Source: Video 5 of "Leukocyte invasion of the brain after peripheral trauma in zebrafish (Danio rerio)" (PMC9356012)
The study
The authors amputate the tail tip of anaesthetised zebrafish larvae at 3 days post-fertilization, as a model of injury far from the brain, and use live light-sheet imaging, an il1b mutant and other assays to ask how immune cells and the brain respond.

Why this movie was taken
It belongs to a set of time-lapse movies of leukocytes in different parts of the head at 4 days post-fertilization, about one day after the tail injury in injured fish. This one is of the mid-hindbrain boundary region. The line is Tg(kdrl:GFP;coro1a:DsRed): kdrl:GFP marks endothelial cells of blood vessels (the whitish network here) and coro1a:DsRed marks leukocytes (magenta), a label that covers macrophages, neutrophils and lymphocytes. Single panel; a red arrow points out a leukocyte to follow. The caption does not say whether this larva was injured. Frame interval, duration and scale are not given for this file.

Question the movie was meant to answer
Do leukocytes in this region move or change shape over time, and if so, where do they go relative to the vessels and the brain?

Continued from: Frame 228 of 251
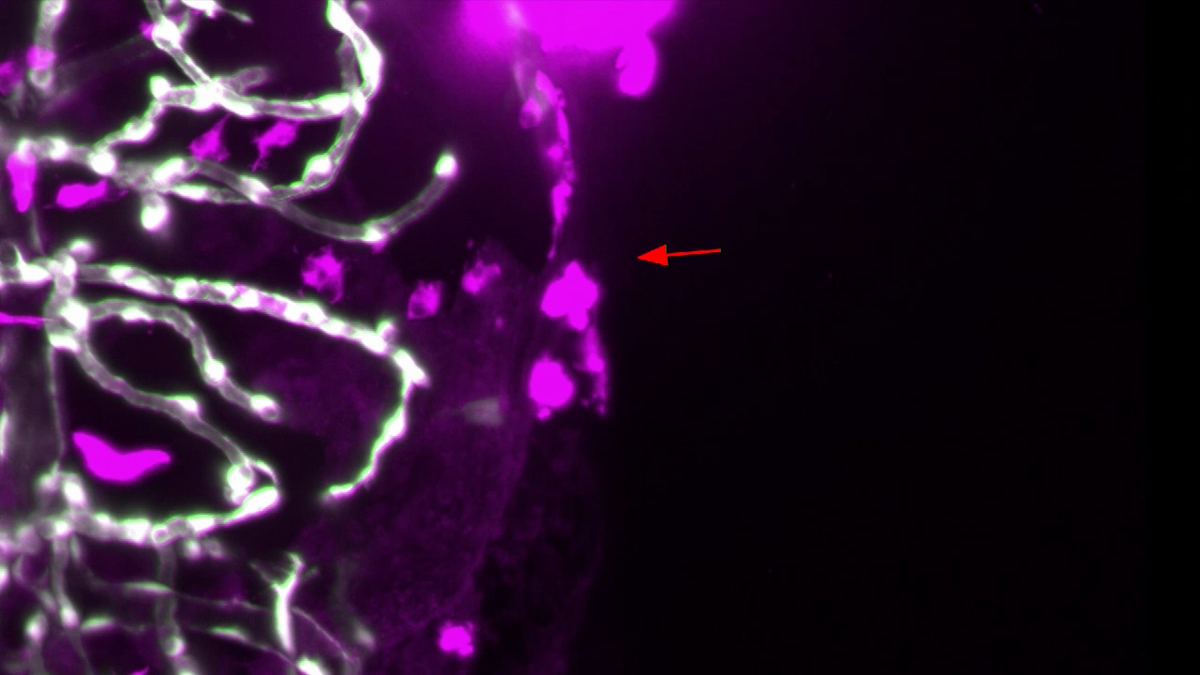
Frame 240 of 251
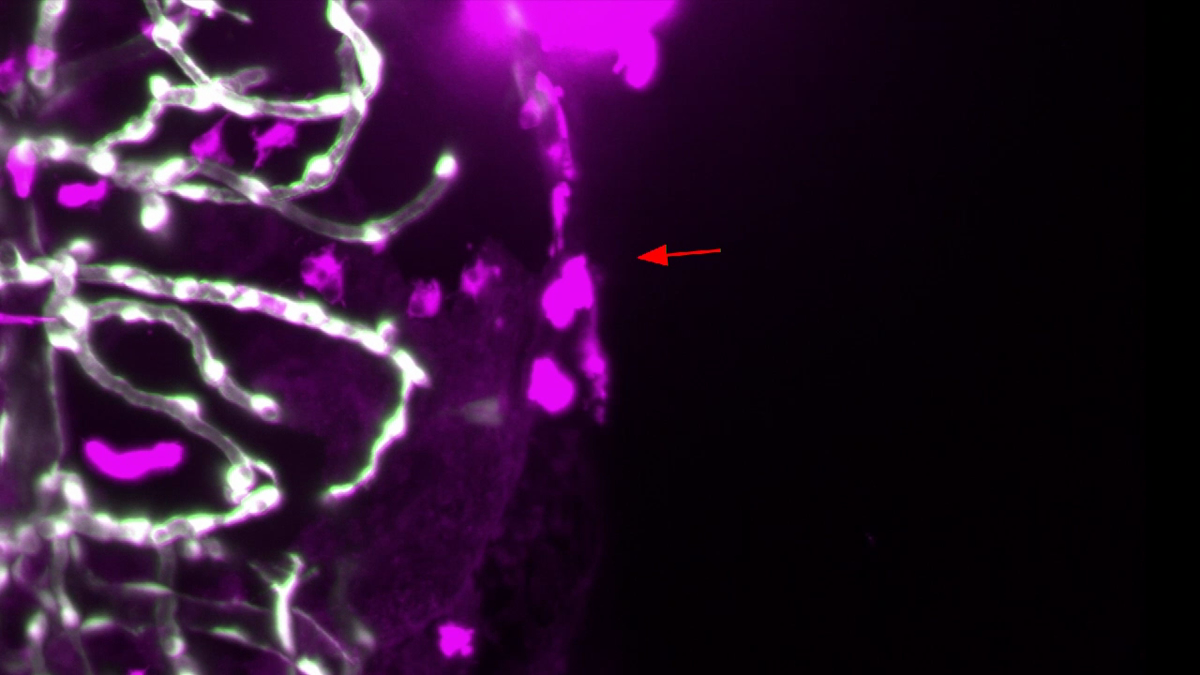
The midline leukocyte keeps crawling away from the midline, now with its rear catching up with its front. Both ends move by a similar amount, the pointed tail rounds off and the front becomes broad and blunt, turning the bent crescent into a shallow curve. This fits tail retraction, probably driven by myosin, following the earlier stretch. The cell stays in the space between vessels, which keep their course.

At the head margin, the compact arrowed body draws in its side lobes and pushes one blunt lobe along the edge toward its neighbour, nearly closing the gap. Contact is not clear, because the neighbour's slender process has become thin and broken. The ragged strand persists behind the body, so the outer cell's rear has not fully caught up, if the strand is its rear. The brain-side oval cell withdraws its knobs and turns angular. None enters the brain.

The vacuolated phagocyte stays put, while a caudal leukocyte puts out short spikes again. All this is one late recorded step.

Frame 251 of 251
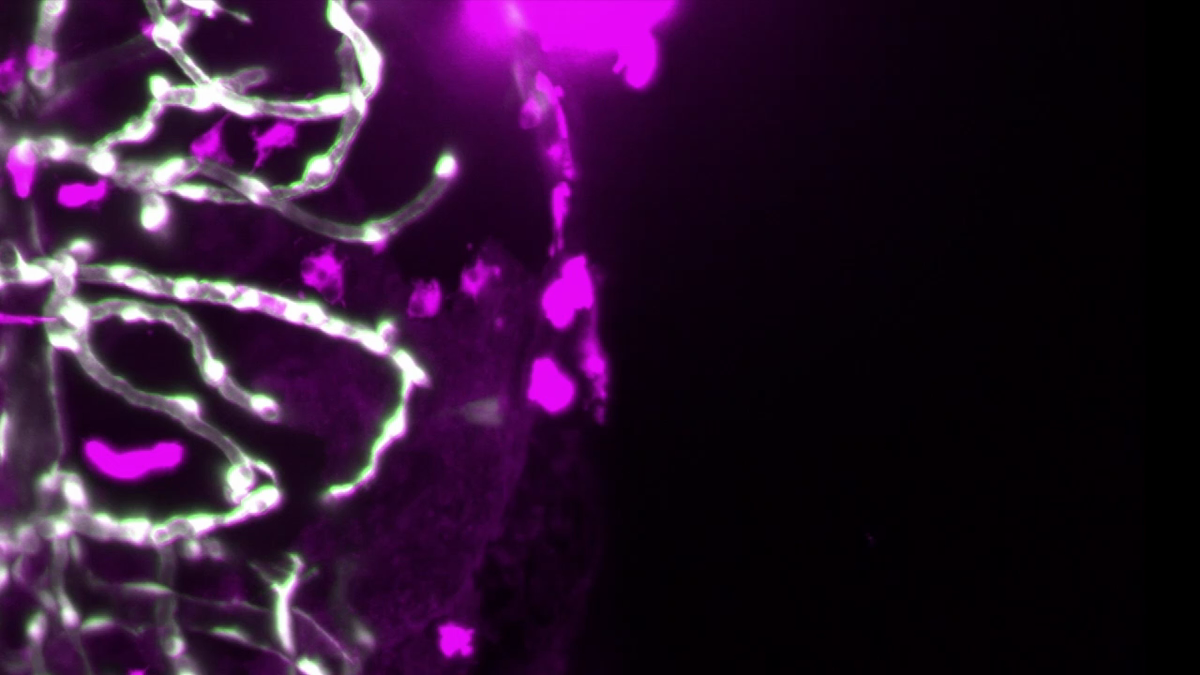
No leukocyte or vessel visibly changes over this last interval, so the final time point is most likely being held; only the annotation arrow goes. The midline leukocyte keeps its shallow curve between the vessels, the arrowed body keeps its blunt lobe close to its neighbour, and the ragged strand still trails behind it. Whether that strand would be pulled in, or contact completed, stays open.

Taken together, the movie shows leukocytes in this region behaving in different ways. One large cell crossed a vessel branch in projection and crawled through the space beyond. A second midline cell went caudally from a vessel and came back to it. The marginal cells repeatedly touched, separated and regathered along the head's edge without visibly entering the brain, while one caudal leukocyte did move from the head's side toward the hindbrain before leaving view. The vacuolated, probably phagocytic cell reworked its processes in place. This larva's injury status is not given, so none of this can be assigned to the tail wound or IL-1β; leukocytes also occupy and reshape along this same edge in the uninjured larva of Video 1.

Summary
In this 4-day larva, coro1a:DsRed leukocytes move and reshape around a kdrl:GFP vessel network that holds its layout, apart from a small early drift of the whole head. The file holds 21 time points, each shown for about 12 frames; the interval between them is not given, so speeds cannot be stated. One large, smooth leukocyte starts inside a vessel loop, crosses its lower branch in projection (frames 13–52), stretches and turns near the midline (62–149), then crawls away through the space between vessels (162–240), a path of between two and three of its own lengths. Its broad front and narrow rear fit amoeboid movement, probably by actin protrusion and myosin contraction. A second midline leukocyte leaves a more rostral vessel, creeps caudally, then returns to it (by 228). A caudal leukocyte moves from the head's side toward the hindbrain vessels (1–102) before leaving view. Irregular, vacuolated cells, probably macrophages or early microglia, mostly rework processes in place. At the head margin, the arrowed mass resolves into several leukocytes: it becomes lobed (102), the arrowed cell separates (137–162), three bodies are distinct (190), and the arrowed and outer cells regather (213–228), leaving a ragged strand. The movie thus shows roaming, surveying and contact-making behaviours side by side.

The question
Partly answered. Leukocytes clearly move and change shape: compare frames 1, 62, 126, 190 and 251. The large cell goes from inside a vessel loop, across its lower branch, to the midline and then laterally between vessels; the projection cannot show whether it passed over, under or through the wall, or how deep it lay. The arrowed marginal cells shift and regather along the head's edge and do not visibly enter the brain. The caudal leukocyte does head brainward. Videos 6 and 7 are neighbouring views of this same larva and recording: Video 6 follows the large cell, and Video 7 follows the caudal leukocyte until it overlaps the hindbrain vessels. The vacuolated cell stays beside its vessel. No common direction appears. Cell identity, speed and any effect of tail injury or il1b remain unanswered. The injury status is not given, and Videos 1, 2 and 4 show other larvae. In the uninjured larva of Video 1, leukocytes also sit and reshape along this edge behind the eye, so their presence there does not by itself indicate a response to injury.

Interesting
First, the elongated, spiky cell near the margin becomes two compartment-bearing bodies: an internal edge appears (140), then a waist (152), then a gap (165) that widens (190). This could be two touching phagocytes parting, or a division. No rounding up is seen beforehand, which leans toward parting. I am fairly sure of the two bodies, unsure of the cause. Nuclear-labelled macrophages (mpeg1 line) imaged at high z-resolution would tell.

Second, the marginal leukocytes separate and regather, leaving a ragged strand (228–251). This could reflect attraction between leukocytes, a shared local cue, or confinement along a tissue border; the strand may be a lagging rear or shed material. The regrouping is moderately certain. Photoconverting single cells and tracking them in 3D would separate these.

Third, the very bright mass at the rostral margin is the back of the eye, judging from the whole-head movies, and a leukocyte-like body moves at its edge: it is hooked at 126, free of the glare by 143, still separate at 177, and joined to it again by 208. It is probably a leukocyte roaming behind the eye, with moderate confidence, because saturation hides where it goes and why the eye is so bright. Lower exposure, unlabelled siblings and neutrophil or macrophage markers would test this.

